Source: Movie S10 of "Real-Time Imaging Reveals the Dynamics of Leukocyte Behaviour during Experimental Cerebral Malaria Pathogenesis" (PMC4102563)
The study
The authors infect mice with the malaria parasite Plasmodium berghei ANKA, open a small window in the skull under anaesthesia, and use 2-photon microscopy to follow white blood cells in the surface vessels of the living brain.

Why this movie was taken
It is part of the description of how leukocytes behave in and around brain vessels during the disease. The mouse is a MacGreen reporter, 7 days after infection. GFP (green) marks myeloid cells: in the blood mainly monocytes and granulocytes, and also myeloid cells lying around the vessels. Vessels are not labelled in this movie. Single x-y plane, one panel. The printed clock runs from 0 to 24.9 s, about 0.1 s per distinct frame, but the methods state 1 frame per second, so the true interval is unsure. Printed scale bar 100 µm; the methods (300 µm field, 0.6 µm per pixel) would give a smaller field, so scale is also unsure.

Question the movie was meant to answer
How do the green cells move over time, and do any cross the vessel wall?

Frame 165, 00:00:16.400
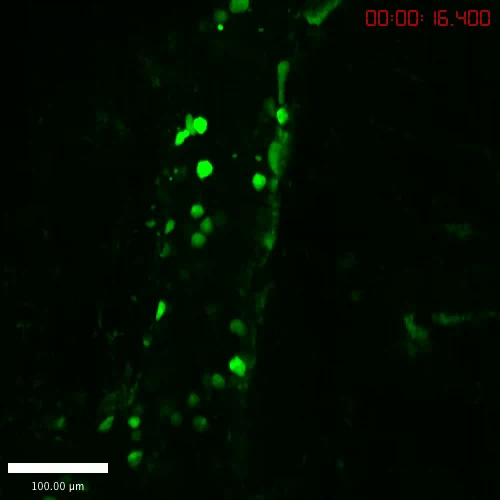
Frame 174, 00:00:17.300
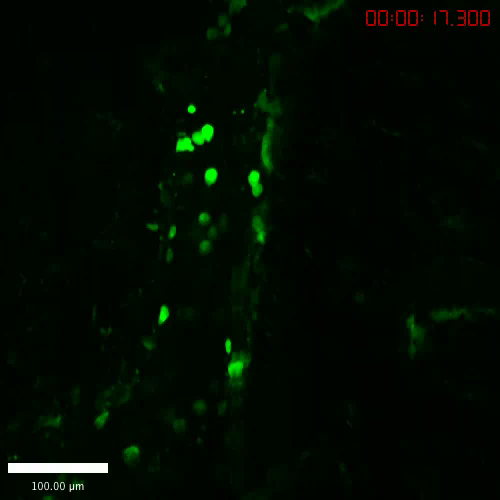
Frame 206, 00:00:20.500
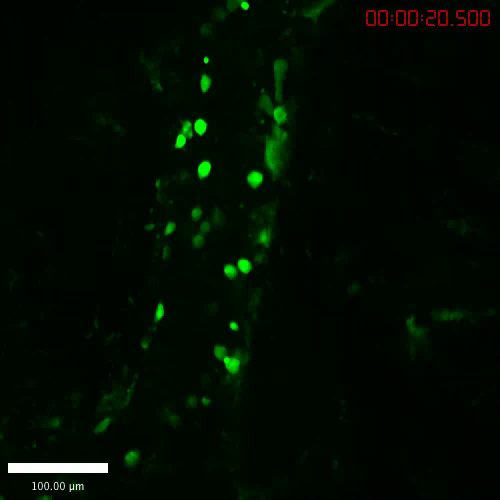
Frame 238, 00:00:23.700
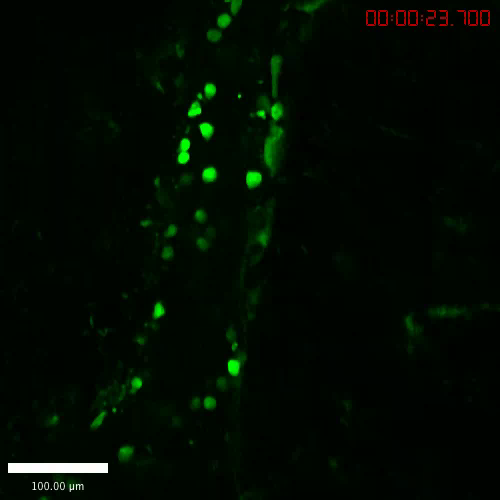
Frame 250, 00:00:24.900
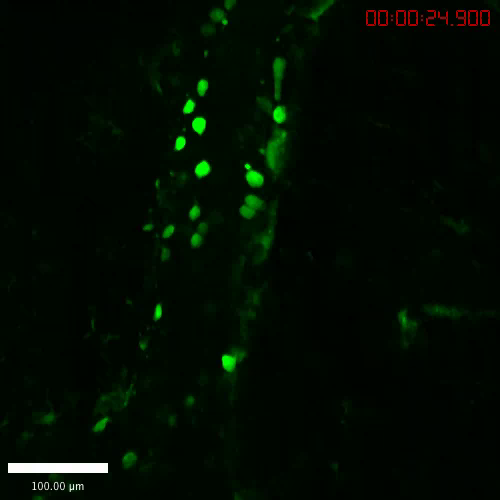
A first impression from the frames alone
Two rolling leukocytes stop in succession just downstream of already arrested cells. Frames show: two rollers brake against a member of the top pair, slip past it, stop within a few cell diameters by about frames 180 and 208, and are still there at frame 250. At least two others on the same route move on, and the held cell on the opposite bank keeps no visitor for long. Established: bound leukocytes can tether passing ones (secondary capture), which is thought to matter more in larger venules. Inference: the adherent cluster may seed its own growth. Locally dense endothelial ligand or sheltered flow behind the pair would look the same.

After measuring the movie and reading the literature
Two rolling white cells stop beside bound ones
In one brain vessel of a malaria-infected mouse, two of about nine or ten white blood cells that rolled into a pair of stuck cells slipped past and stuck about 15–25 µm further on, too few to show that the stuck cells caused it.

What is missing comes first. Adhesion molecules, shear and depth are not imaged, and bare wall on the same bank is too scarce to give a comparison rate, so the cause cannot be tested here.

What is seen: white cells travel upward in this inflamed surface vessel. Many are stuck along the left bank and more roll past on the right. At one pair of stuck cells, 2 of about 9–10 full-size rollers stopped just beyond: 2 of 6 in frames 129–250, none of about 3–4 in frames 1–20. The first meets the right-hand member in frames 172–174, is past it in 175, creeps for about four frames and stays, about 41 px on. The second slows through frames 200–205 against the left-hand member, is past it by 207 and stays, 23 px from the right-hand member. Both places were dark before and bright after while neighbours held still, so this is arrival and not focus. A third apparent gain is a focus or drift effect.

Figure S6A shows the same field and supports 0.6 µm per pixel; roller speeds fit one frame per second. The stops are then about 25 and 14 µm beyond the pair and last about 71 and 43 s.

Does the stuck pair seed growth? Against it: seven or eight passers left, one after being held for six frames. In 20–28 crossings of a held cell on the right bank there were no stops, which shows that a bound cell is not enough, although that bank is also faster. Fisher p is 0.05–0.13 for the later frames, post hoc. Stuck cells are so dense on the left that two random stops would both look 'just downstream' 26–49% of the time. The second roller slows before contact and was probably rolling further upstream, which is not textbook capture of a free-flowing cell. For it: both stops follow contact and sit beyond the same pair, and downstream capture at an adherent neutrophil is described in flow chambers (PMC3281875).

The passages read in the source paper count rolling and adherent cells, and its figure of this field does not show the stops. None of five other movies gave a clear repeat, but they were short, crowded or only sampled. The stops are real. The likeliest reading is ordinary arrest on adhesive wall; seeding is an untested rival. Many vessels, tracked with stopping per pass at matched speed, would decide.

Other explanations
1. Bound cells seed the stops through slowed contact or a sheltered wake: about 20% (lowered from 25% after). For: contact precedes both of 2 stops; downstream arrest by an adherent neutrophil is described in a flow chamber (PMC3281875). Against: about 7–8 of 9–10 passers left, one after being held six frames; 0 stops on the right bank in about 20–28 crossings, though that bank also differs in speed.

2. Classical secondary capture of free-flowing cells: under 10%. Against: both cells were in slow wall contact before the pair and end 14–25 µm away. For: several rollers are first clearly seen only 50–60 px upstream, so capture out of plane is not excluded.

3. Focus or drift, cells already bound: under 3%. Both are followed nearly frame by frame, sites were dark beforehand and neighbours stay put. It does explain the gain at (280,116).

4. Temporary holds: about 71 and 43 frames to the end of the record. They meet the paper's 30 s rule only if the interval is 1 s.

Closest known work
Nearest: PMC3281875 (opened by keyword), a flow-chamber study stating that moving tumour cells tend to be captured on the downstream side of an adherent neutrophil, explained by lower drag and contact time. Same: downstream arrest of an arriving cell at an adherent leukocyte. Different: tumour cells, in vitro, in contact; here GFP+ (probably monocyte) cells in vivo, 14–25 µm beyond. Left as new: two filmed events in an infected brain vessel, with no mechanism.

PMC4222339 (opened by keyword): leukocyte arrest narrows postcapillary venules in P. berghei ANKA mice; no neighbour-dependent arrest in the passages read.

PMC4102563 (source, opened): counts and speeds, not neighbour effects.

PMC3539661 and PMC3118350: abstracts only, a protocol and leukocyte accumulation in the same model.

Secondary capture by L-selectin/PSGL-1 and modelled hydrodynamic recruitment are recalled from memory; the original papers did not come up in searches 22, 23, 25, 26, 32, 33.

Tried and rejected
Focus artefact for the two arrivals: rejected, they are tracked in. Third arrest at (280,116): rejected, already visible. Net gains between frames 1–30 and 90–119: paired drift gains and losses, no new arrest. Small bright particles on the same route: not counted as cells; several pause at the pair and then move on. Left versus right bank as a test of seeding: suggestive at best, since speed, ligand and passer mix also differ. Early passes at the same pair, added on re-check: no stop in about 3–4, but those cells are dim and partly out of plane. Automatic right-bank tracking mislinks some cells, so only ranges are given.

